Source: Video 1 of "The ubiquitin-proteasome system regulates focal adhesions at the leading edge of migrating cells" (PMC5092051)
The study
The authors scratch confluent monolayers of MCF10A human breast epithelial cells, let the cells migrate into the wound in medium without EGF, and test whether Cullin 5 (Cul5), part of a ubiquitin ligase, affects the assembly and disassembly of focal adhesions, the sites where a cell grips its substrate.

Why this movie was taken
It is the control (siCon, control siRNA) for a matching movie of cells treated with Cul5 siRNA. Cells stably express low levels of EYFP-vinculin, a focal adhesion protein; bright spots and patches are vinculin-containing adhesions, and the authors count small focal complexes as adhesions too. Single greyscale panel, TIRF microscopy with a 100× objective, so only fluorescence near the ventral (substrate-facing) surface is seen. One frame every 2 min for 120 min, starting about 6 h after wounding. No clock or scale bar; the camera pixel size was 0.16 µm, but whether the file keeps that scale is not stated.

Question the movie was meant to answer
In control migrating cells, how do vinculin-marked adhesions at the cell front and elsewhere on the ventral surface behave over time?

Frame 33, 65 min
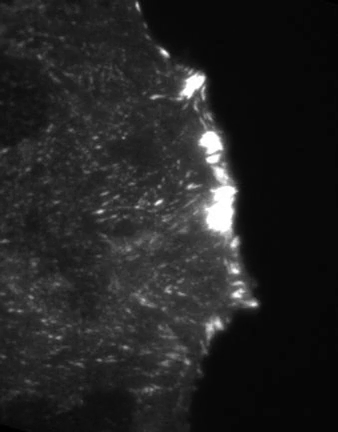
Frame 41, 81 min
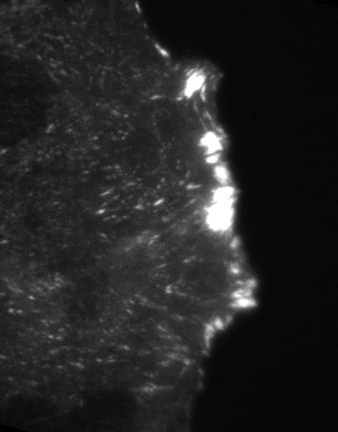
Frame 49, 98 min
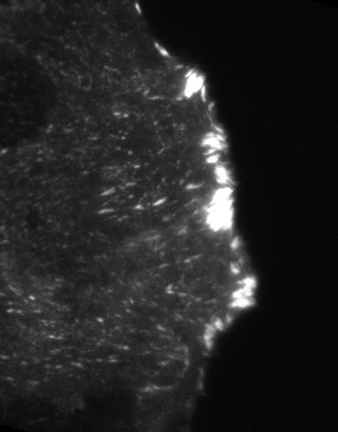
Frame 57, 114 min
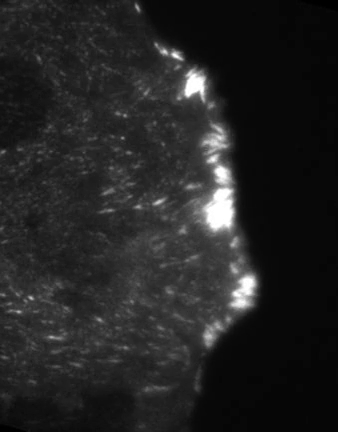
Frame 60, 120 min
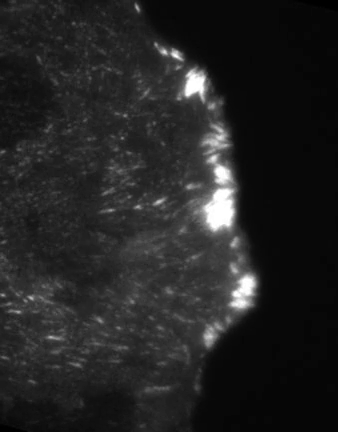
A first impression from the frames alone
A long-lived anchor splays into separate parallel adhesions while its neighbour stays intact. Seen: the middle cluster is compact and saturated until about 81 min. It then loses its dense core, shows parallel slats across its outer side by 96-98 min, and is a dimmer fan by 112-114 min. The lowest cluster, in the same field and focus, stays saturated. Known: vinculin retention generally depends on load and talin engagement, and large adhesions can split. Inference: inner loss with outer gain suggests that grip is remodelled locally rather than released across the whole cell. The fan may show that the 'cluster' was always several adhesions, each on its own actin bundle, hidden by saturation. The selectivity within one field is the unusual part.

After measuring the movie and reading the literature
One anchor cluster fades; its parts become visible
At the front of a migrating human breast epithelial sheet, one of five bright vinculin clusters fades while the other four stay bright, and the parallel pieces that seem to split off were in large part there from the start, hidden by overexposure, with a few gaining signal on the outer side.

What could not be tested comes first: the video is overexposed at the bright clusters, and there are no actin or force data and no second event. Cause and mechanism are therefore open.

The movie shows the advancing edge of a control epithelial sheet, held at the front by a few very bright vinculin clusters. The first reader saw the middle one splay into parallel adhesions late in the film while its lower neighbour stayed intact.

The fading is real and local. Of five bright clusters, one (the middle) loses all its overexposed pixels, 244 to none between about 80 and 118 minutes; the other four keep or gain most of theirs. Drift is below a pixel and the rest of the cell barely dims. In pixels that are never overexposed after 98 minutes, the loss is fastest on the inner side and absent at the outermost edge.

Two parts of the story need correcting. The cluster was not unchanged until 81 minutes: it shrinks from about 31-43 minutes, with a faster phase from 85-89 minutes. The neighbour also loses about a quarter of its peak overexposed area and becomes notched, so it is not untouched, and its core cannot be read.

Second, the apparent splitting is in large part unmasking. A slit is visible in the first frame. The source paper's Figure 1a shows the same field near time zero with less overexposure, and there the cluster is already three parallel, oblique adhesions. As a control I brightened the late fan 2.5-fold and clipped it: it turned back into a compact blob. The reader's own alternative is the better one.

Some true remodelling remains. An outer strip and a new slat gain signal, though an older outer lobe loses it, and the brightened fan covers about 145 pixels that were dimmer before. Finer splitting is not excluded. I infer ordinary disassembly of mature adhesions with new assembly at the slowly moving margin. The loss rate, about 0.02 per minute, exceeds the control-front mean of 0.008 and the few large control adhesions plotted in Figure 1-figure supplement 2, but the display scale is unknown.

The authors describe stable, heterogeneous front adhesions. Their colour projection ends at 100 minutes and shows the outer rim, not the final fading. Splits and merges are routine events in the tracking method they used. The siCul5 movie has no comparable cluster. I score it low: real fading of one site, known in kind, made to look like splitting by overexposure.

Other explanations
1. One solid adhesion truly splits into slats (about 12%). For: object count rises; more slats late than the three adhesions in Fig 1a. Against: Fig 1a at t~0 and the clipping test.
2. Display, bleaching or focus artefact only (about 3%). For: heavy saturation; soft frames f34, f47. Against: 4 of 5 clusters keep or gain most of their saturated area; interior nearly constant.
3. The lowest cluster dims in parallel beneath saturation (partly true). For: peak saturated area falls about 25%, notched outer face. Against: 78% of its pixels saturated at f41 remain so against 0% in the middle. Its core cannot be read.
4. Local drop in contractile load as the cause (compatible with the best explanation; untested). For: blocking contractility disorders bundles and releases vinculin, tau 25-28 min (PMC3767655). Against: no force or actin data; some outer adhesions gain.

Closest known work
Nearest: PMC5092051 (source, opened): same field; the three parallel adhesions in Fig 1a, slow heterogeneous disassembly, outer rim in Fig 1c. Left as new: only the description of this one cluster's late, inner-first fading.
PMC3136503 (opened at passages): the FAAS method; treats split births and merges of adhesions as routine tracking events and excludes splits from rate fits. Differs: paxillin in fibroblasts, no large wound-edge clusters.
PMC3767655 (opened at passages): drug-blocked contractility gives disordered bundles and gradual vinculin loss. Differs: whole-cell drug effect.
PMC4491829 (opened at passages): vinculin tension against adhesion area; stable subgroup possibly removed by microtubules. Differs: no substructure.
PMC12718634 (opened at passages): enlarged adhesions after CYRI-B loss; nothing on splitting found.
Nine searches (15, 16, 23-26, 29, 30, 38) found no paper on this exact event; they cover titles and abstracts only.

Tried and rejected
Halo outside the cell as a measure of hidden core brightness: too weak and mixed with protrusions. Counting slats along the outer face: 1-4 in the middle and about 2-4 in the lowest, so it does not separate them. Bleaching, drift or focus as sole cause: rejected. siCul5 movie as a repeat: no suitable cluster. True total vinculin: cannot be measured while the display is clipped.

